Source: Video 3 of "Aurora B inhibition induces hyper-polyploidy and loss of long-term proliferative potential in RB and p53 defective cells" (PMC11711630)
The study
The authors treat human tumour cell lines with inhibitors of Aurora B, a kinase that controls chromosome partitioning and exit from mitosis. Earlier work showed that such inhibitors make cells fail cytokinesis and become polyploid. The authors follow what later becomes of treated cells that lack RB and p53 function.

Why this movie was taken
It shows C33A cells (RB and p53 defective by mutation) given 200 nM AZD2811, an Aurora B inhibitor, which was then washed out and replaced with fresh medium. The supplement says 3 days of drug; the matching figure legend says 2. Imaging ran from day 6 to day 10 after treatment began, one frame every 30 min. Single panel, greyscale transmitted light (looks like phase contrast), no fluorescent marker mentioned. Cyan and yellow arrowheads in the first frame point to individual cells. The scale bar is labelled 50 pixels; its size in µm is unsure. An untreated control is in a separate movie.

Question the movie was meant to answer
After the drug is removed, do these cells divide, and what becomes of them and any daughters?

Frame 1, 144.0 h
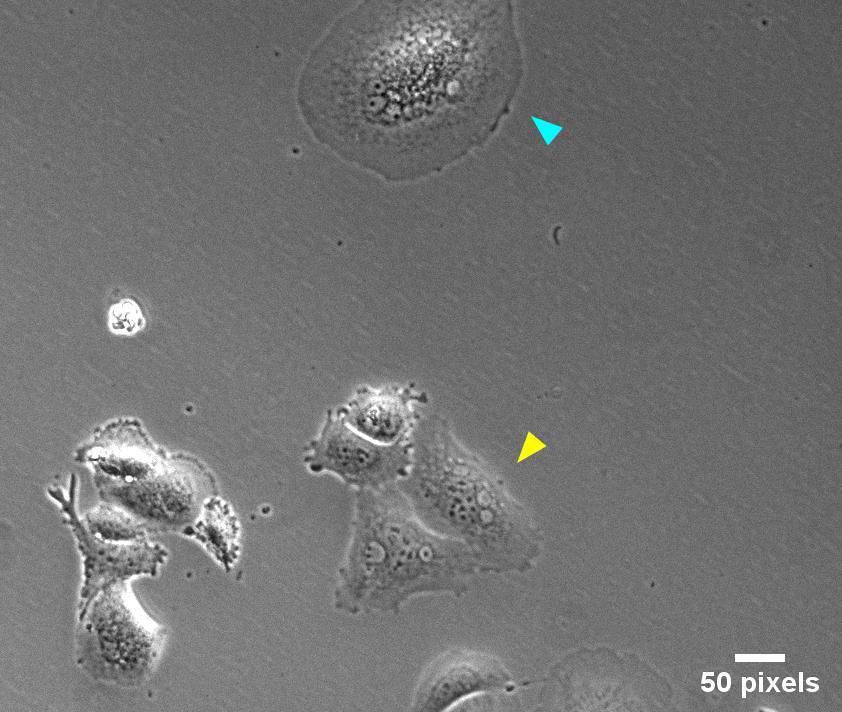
These are C33A cervical carcinoma cells, three to four days after an Aurora B inhibitor was washed out. Aurora B normally corrects faulty kinetochore-microtubule attachments, supports the spindle checkpoint, and helps the central spindle and cleavage furrow split the cell. Without its activity, cells typically leave mitosis undivided, with doubled genomes and extra centrosomes. In many cells p53, p21 and RB would then block another S phase. C33A lacks working p53 and RB, so DNA replication can continue. With the kinase presumably active again, the movie asks whether these enlarged cells can still divide, and whether any daughters survive.

At present the population is sparse and very uneven in size, as expected after repeated failed divisions. The upper marked cell is a giant, thinly spread, with granules and vacuoles crowded around its centre, covering several times the area of the small clustered cells. The second marked cell is also broad, flat and vacuolated. Both are probably polyploid, though phase contrast does not measure DNA. Neither is rounded for mitosis. Two small cells pressed together beside the second could be sisters or simply neighbours. Smaller cells extend ruffled edges and processes, so they remain adherent and active, while an isolated, shrunken, refractile body is probably a dead cell.

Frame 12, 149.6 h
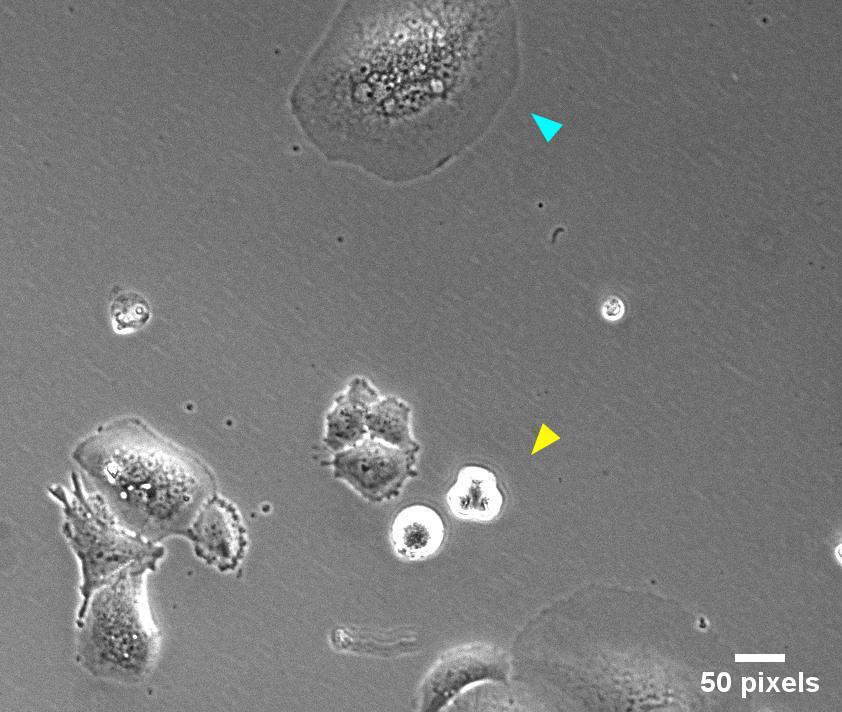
Several cells now enter mitosis within hours, so earlier failed divisions have not stopped them cycling. The upper of the two small paired cells rounds by 147.1 h and by 148.6 h is replaced by two flattened cells, an apparently complete two-way division. That suggests Aurora B activity is again sufficient for cytokinesis, at least in a smaller cell.

The marked broad cell is still flat at 147.6 h, rounded with condensed chromatin at 148.6 h, and three-lobed at 149.6 h, its dark chromatin split toward the lobes. This looks like a tripolar anaphase with furrows starting between the poles, probably driven by extra centrosomes left from failed divisions. Such a spindle would deal chromosomes out unequally. The furrows are not finished, so three separate daughters are not yet assured.

Its large neighbour has also rounded around a central chromosome mass, probably before anaphase. The giant marked cell stays flat, in interphase.

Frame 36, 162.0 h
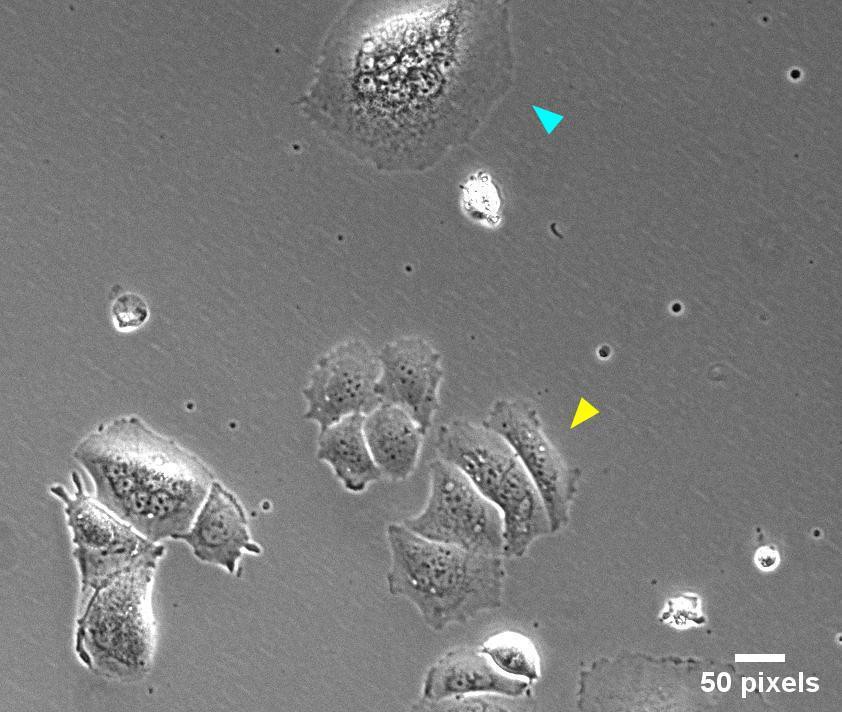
The marked cell first splits three ways, then two of the three parts fuse back. At 150.2 and 150.7 h it is three rounded bodies, each with its own dark material, so chromatin had gone to three poles and all the furrows had cut in deeply. By 151.2 h only two flattening cells remain, so one furrow regressed. The larger daughter probably holds two chromosome sets, although phase contrast cannot prove it is binucleate. The rounded neighbour divides in two at 150.7 h. All four cells then spread steadily, with clear boundaries and active ruffling edges, so cytokinesis works again, though a flat, healthy-looking daughter may still carry unbalanced chromosomes.

In the small-cell group, the lowest cell is rounded by 155.3 h and two by 156.3 h, a second apparently clean bipolar division there.

The marked giant still has not entered mitosis; its centre becomes more vacuolated, probably from stress or organelle remodelling. Near the lower edge, another very thin giant develops deep notches in its margin from 153.8 h and draws back, but by 162.0 h its scalloped edge has advanced again, so it remains attached. New refractile bodies look dead, but their origin is unclear.

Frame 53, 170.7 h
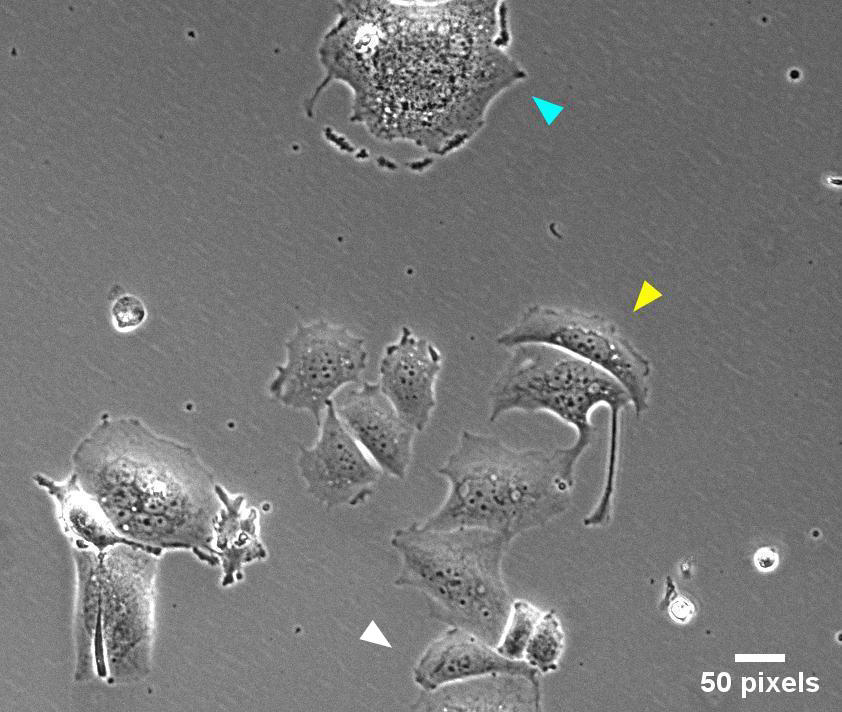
The marked giant finally enters mitosis, cleaves partly, then fuses back into one cell. Still spread at 165.0 h, it is a sphere around dark central material by 165.6 h, tethered by retraction fibres. It is many-lobed at 167.6 h and at 168.1 h shows three large lobes, each with its own dark mass. The clefts fade from 168.6 h, and by 170.2 h one broad, granular sheet lies within the old footprint. So size and vacuolation had not taken it out of the cycle. Probably many extra centrosomes built a multipolar spindle whose furrows regressed, leaving one multinucleate cell. A small separated lobe, or a partition beyond the field edge, cannot be excluded.

Smaller cells divide more cleanly: near the lower edge, a rounding cell becomes two by 163.5 h, and both remain attached.

The small cell beside the left-hand large cell collapses from about 164.5 h into a shrunken, spiky, vacuolated remnant, probably dying. The bright mass briefly over it is probably a detached cell drifting past. The thin lower giant, spread again until 163.0 h, is replaced at 163.5 h by a bright, curved edge and then is out of view; mitotic rounding and detachment are both possible.

The second marked cell's daughters survive and migrate, one trailing long tails, without dividing again.

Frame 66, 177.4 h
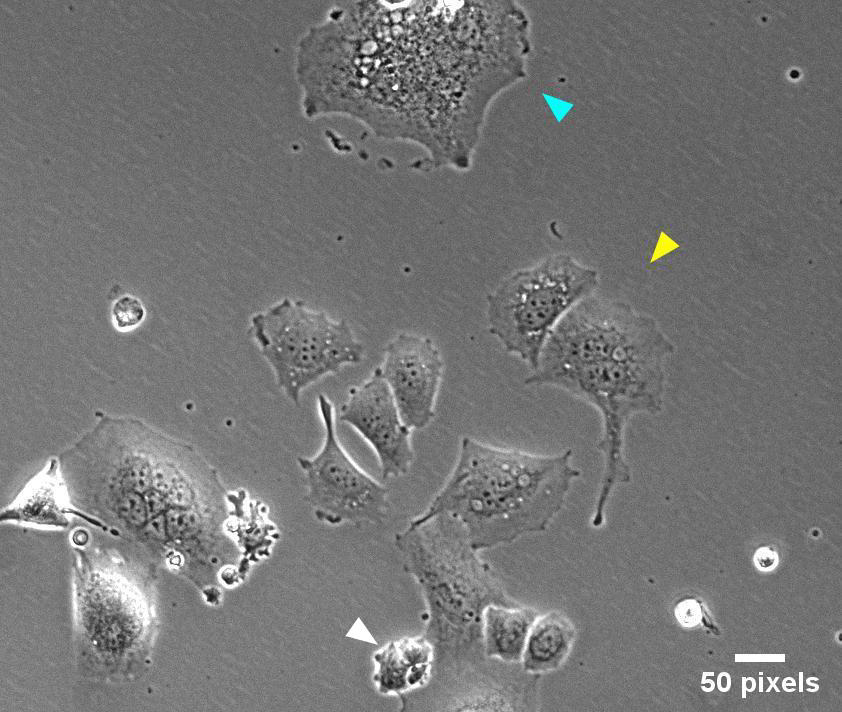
The marked cell near the lower edge enters mitosis and its exit goes wrong, while other cells survive with abnormal nuclei or collapse. It draws in its processes by 175.3 h, leaving one thin tether by 175.8 h, and is a sphere around compact central chromatin at 176.3 h. At 176.9 h it is four lobes, each with its own dark mass, and by 177.4 h the clefts are already becoming shallow. That fits a multipolar anaphase, probably with four poles, whose furrows are regressing. Lobes and blebs can also appear in apoptosis, but condensed chromatin followed by separate masses favours mitosis. The compact pair beside it flattens into two distinct, healthy-looking cells.

The marked giant re-spreads as one sheet with enlarging vacuoles, supporting failed partition. In the large left-hand cell, tightly packed compartments containing nucleoli become clear, probably many micronuclei or nuclear lobes sharing one cytoplasm; it survives regardless. The spiky remnant beside it breaks into beads, strengthening the case for death.

The second marked cell's daughters stay alive and motile, one retracting its long end while the other spreads, still without dividing.

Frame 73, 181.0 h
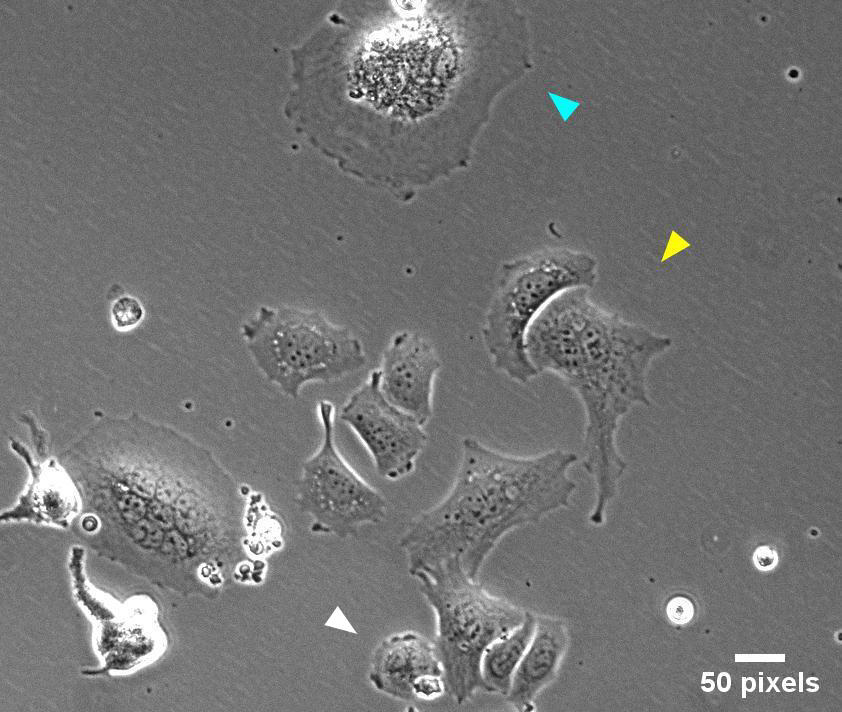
Another large cell enters mitosis, and its exit looks disordered. The thick cell below the multinucleate one draws in from about 177.4 h, is a sphere around dark central material from 178.9 to 179.9 h, then breaks into lobes at 180.4 h, several holding dark masses. By 181.0 h it has pushed out a thick process and its lobes are crowding together, with no separate daughters visible. Competing furrows from a multipolar spindle probably explain the lobes, though death-associated blebbing remains possible.

The lower marked cell completes its failed exit: its lobes merge by about 177.9 h and it flattens into one smoother, granular cell by 181.0 h. The refractile piece at its edge could be a small shed lobe or debris.

The marked giant extends its lamella across its former concave margin, while granules and vacuoles collapse into a dense centre by 180.4 h. That could be organelle clustering under stress or preparation for rounding. The multinucleate cell persists beside the fragmenting remnant, and the second marked cell's daughters remain motile and undivided.

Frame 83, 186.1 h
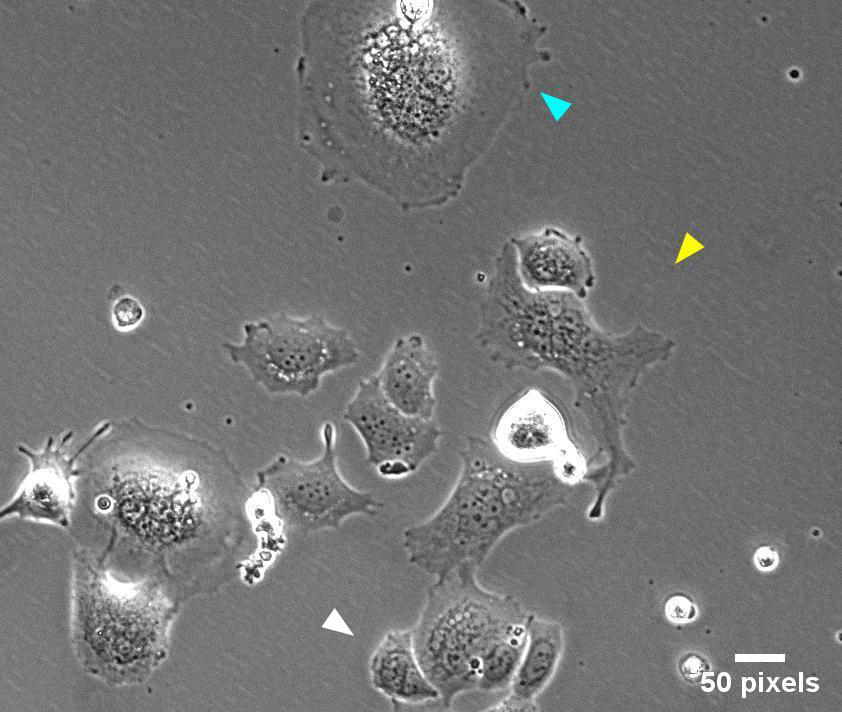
Two large cells pass through mitosis, begin to partition, and come out as what look like single, living cells. The neighbour of the lower marked cell is spread at 181.0 h, rounded by 181.5 h, and at 182.5 h lobed around several dark masses. At 183.0–183.5 h a small, bounded compartment with dark content sits beside a larger one, like an unequal daughter. Its boundary fades at 184.0 h and is gone by 184.6 h, so the small part probably fused back. By 186.1 h there is one broad sheet with crowded, nucleus-like compartments. About an hour rounded argues against a long checkpoint arrest.

The thick cell below the multinucleate one shows internal boundaries at 182.0–182.5 h that also vanish as it re-spreads by 183.5 h, so failed partition now fits better than death. The lower marked cell also stays flat and attached.

The second marked cell's upper daughter withdraws its crescent-shaped tail and compacts while its sister spreads into the space; retraction, early rounding or stress could explain this. The marked giant persists, heavily vacuolated. The refractile teardrop new at 186.1 h probably drifted in, since the cells around it remain accounted for.

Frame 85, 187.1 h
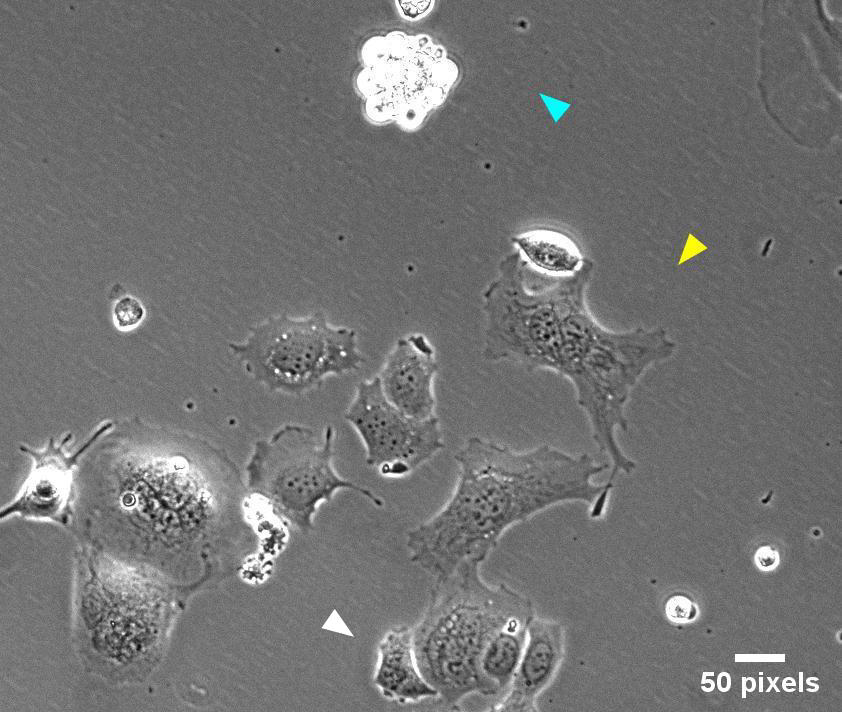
The marked giant abruptly fails, probably by apoptosis. At 186.6 h it is still a broad sheet with a ruffling margin and a vacuole-packed centre; by 187.1 h it is a compact, refractile cluster of blebs, its whole lamella withdrawn. In apoptosis generally, caspase-cleaved ROCK1 drives the actomyosin contraction that detaches and blebs a cell. About 20 h earlier the same cell rounded as a sphere with retraction fibres; neither shows now, which argues against another mitosis. Still, the half-hour gap could hide rounding, and other lobed cells here recovered, so death needs persistence or fragmentation to confirm it.

The second marked cell's upper daughter keeps contracting into a bright-edged lens, consistent with early mitotic rounding or detachment. Its sister stays spread and shows two adjacent nucleus-like compartments, supporting the suspicion that it inherited two chromosome sets.

The refractile teardrop is gone by 186.6 h, as expected of a loose body, and the cells beneath are intact.

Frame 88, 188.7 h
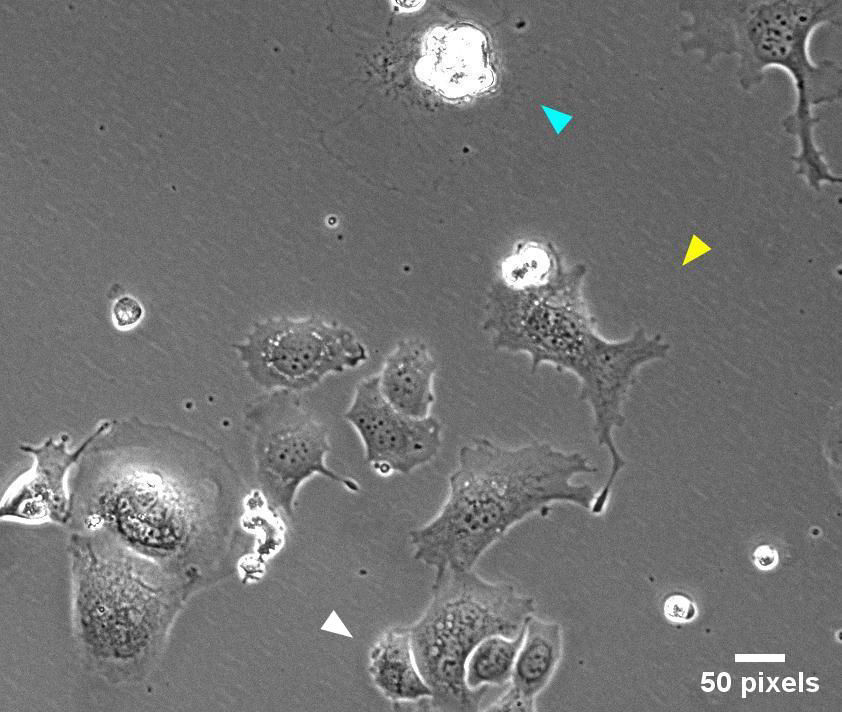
The second marked cell's upper daughter enters its own mitosis, so surviving the first division did not take this lineage out of the cycle. The lens becomes a sphere by 187.6 h, gathers dark chromatin at its centre by 188.1 h, and is two-lobed by 188.7 h with dark material extending into both lobes. That fits anaphase with a furrow forming, after little more than an hour rounded, so the spindle checkpoint was probably satisfied without a long delay. Separation is unfinished, and chromosome balance cannot be judged.

The marked giant's fate is less clear. Its blebs smooth into a near-sphere, and radial fibres, not visible at 187.1 h, appear by 187.6 h and are clear by 188.1 h. By 188.7 h it is lobed again and displaced, beside granular material on its old footprint. It shows no compact dark chromatin at its centre, unlike its rounding 20 h earlier, so death and detachment still fit better than a second mitosis. Vacuoles and its thickness could hide chromatin, however; re-spreading or fragmentation should decide.

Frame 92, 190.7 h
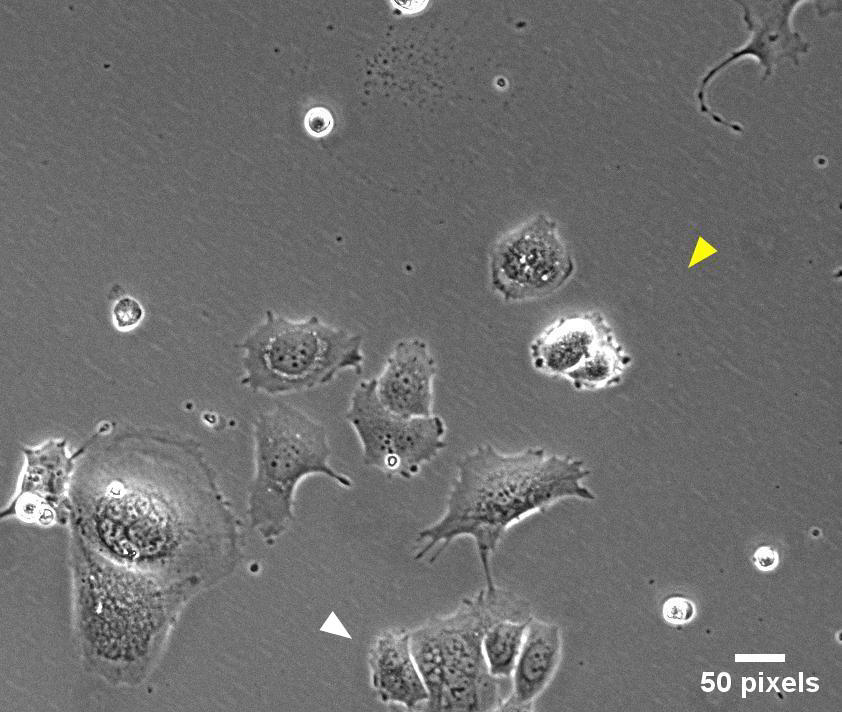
The second marked cell's lineage is still cycling but partitioning badly. The upper daughter's two lobes merge into one rounded body by 189.2 h, then flatten into one granular cell by 190.7 h. Its furrow therefore probably regressed, leaving both chromosome sets in one cell, unless a separated piece was lost between frames. The sister withdraws its sheet by 189.2 h, rounds by 189.7 h, is three-lobed at 190.2 h, and shows two compact bodies starting to spread by 190.7 h. A tripolar exit like the mother's, with one furrow failing, is likely from inherited extra centrosomes. Going from rounding to lobes within about an hour suggests little checkpoint delay, but whether the two bodies have separated is unclear.

The marked giant is lost by 189.2 h and does not return, leaving only granular residue. Blebbing followed by detachment makes death likely; a second mitosis is not supported, since condensed chromatin was never seen, and fragmentation was not seen either. The beaded remnant beside the multinucleate cell also balls up and detaches, while that cell survives.

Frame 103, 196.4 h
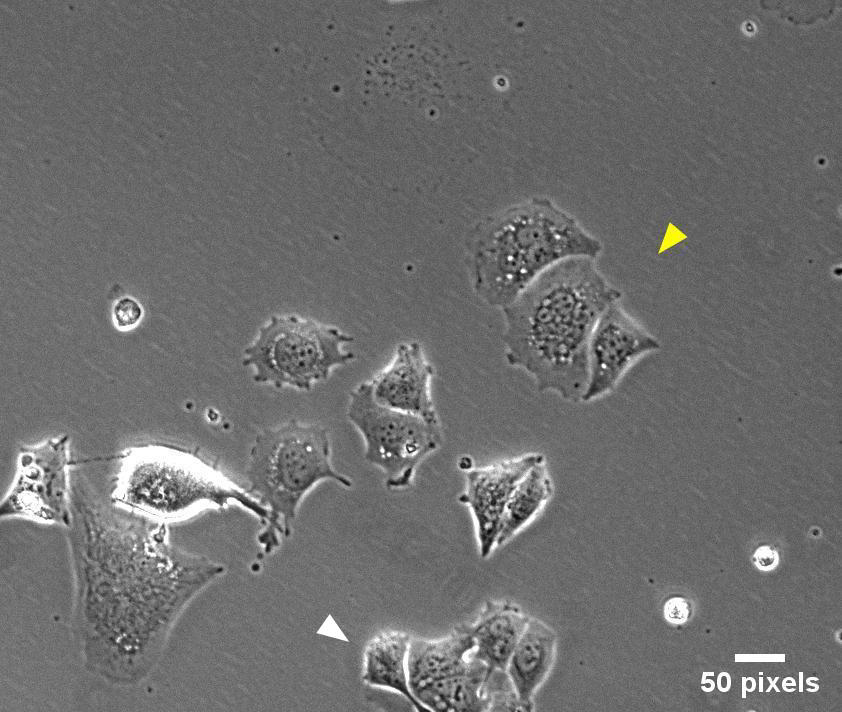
The second marked cell's lineage does complete a division, but an unequal one. The sister's two bodies flatten from 191.7 h with a sharp boundary between them, and by 196.4 h they are a broad cell packed with nucleus-like compartments and a much smaller, wedge-shaped cell. This supports a tripolar exit with one failed furrow, the larger cell probably keeping two of three chromosome sets. The upper daughter re-spreads as one cell, strengthening the case for a regressed furrow.

By contrast, the spindly cell above the lower group divides neatly: a sphere with central dark chromatin at 191.7 h, two similar-sized spheres at 192.8 h, and two adjoining flat cells by 194.3 h. Its cytokinesis is probably bipolar, though chromosome balance remains unseen.

The large multinucleate cell, spread at 195.3 h, has contracted by 196.4 h into a thick, refractile body trailing tethers. Mitotic rounding or death could explain this; neither chromatin condensation nor blebbing is clear enough to decide.

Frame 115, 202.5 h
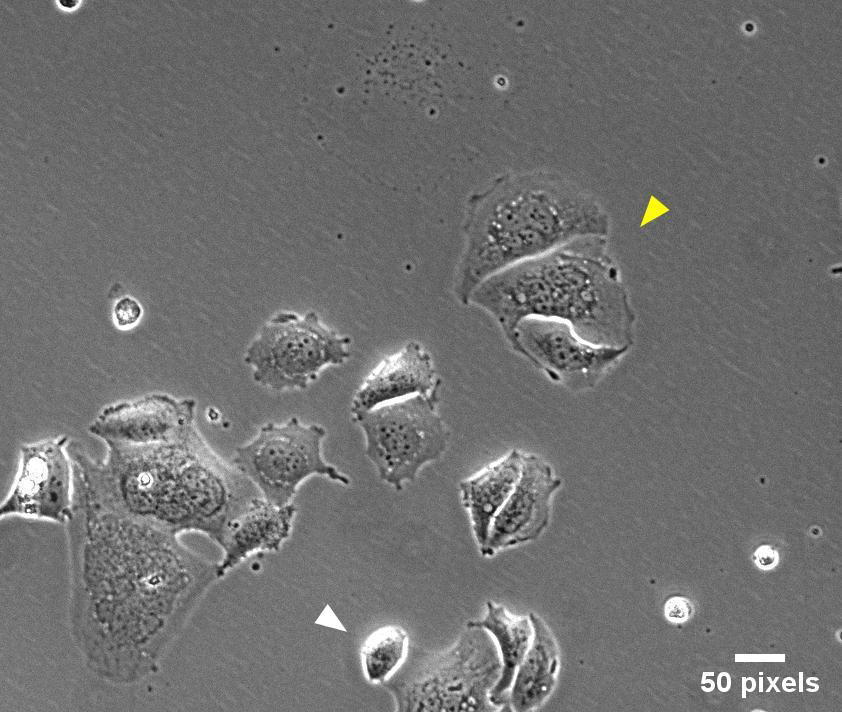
The large multinucleate cell was entering mitosis, not dying, and it now appears to split unequally into three. Its tethered body is nearly spherical around a dark central mass by 196.9 h, with retraction fibres, then bursts into many lobes at 197.9 h. At 200.0 h two rounded bodies with dark chromatin still sit within the central part, and at 201.0 h a bright boundary crosses it, but by 202.0 h these partitions are gone. By 202.5 h a broad central cell with a large, nucleolus-rich nuclear region lies between two much smaller cells. Extra centrosomes probably built a spindle with many poles, whose furrows held at the two edges and regressed in the middle, leaving most of the chromatin in the central cell. The smaller bodies spread and ruffle, but thin bridges could persist, and the lower one, formed where the old tail was anchored, may lack a full nucleus.

The lower marked cell withdraws its process and stays compact and refractile from 198.4 h without dividing. That outlasts the roughly hour-long mitoses seen here, so mitotic arrest, weakening adhesion or early death are all possible.

The second marked cell's three descendants survive, the smallest sliding along its larger sister; unequal inheritance has not yet been lethal.

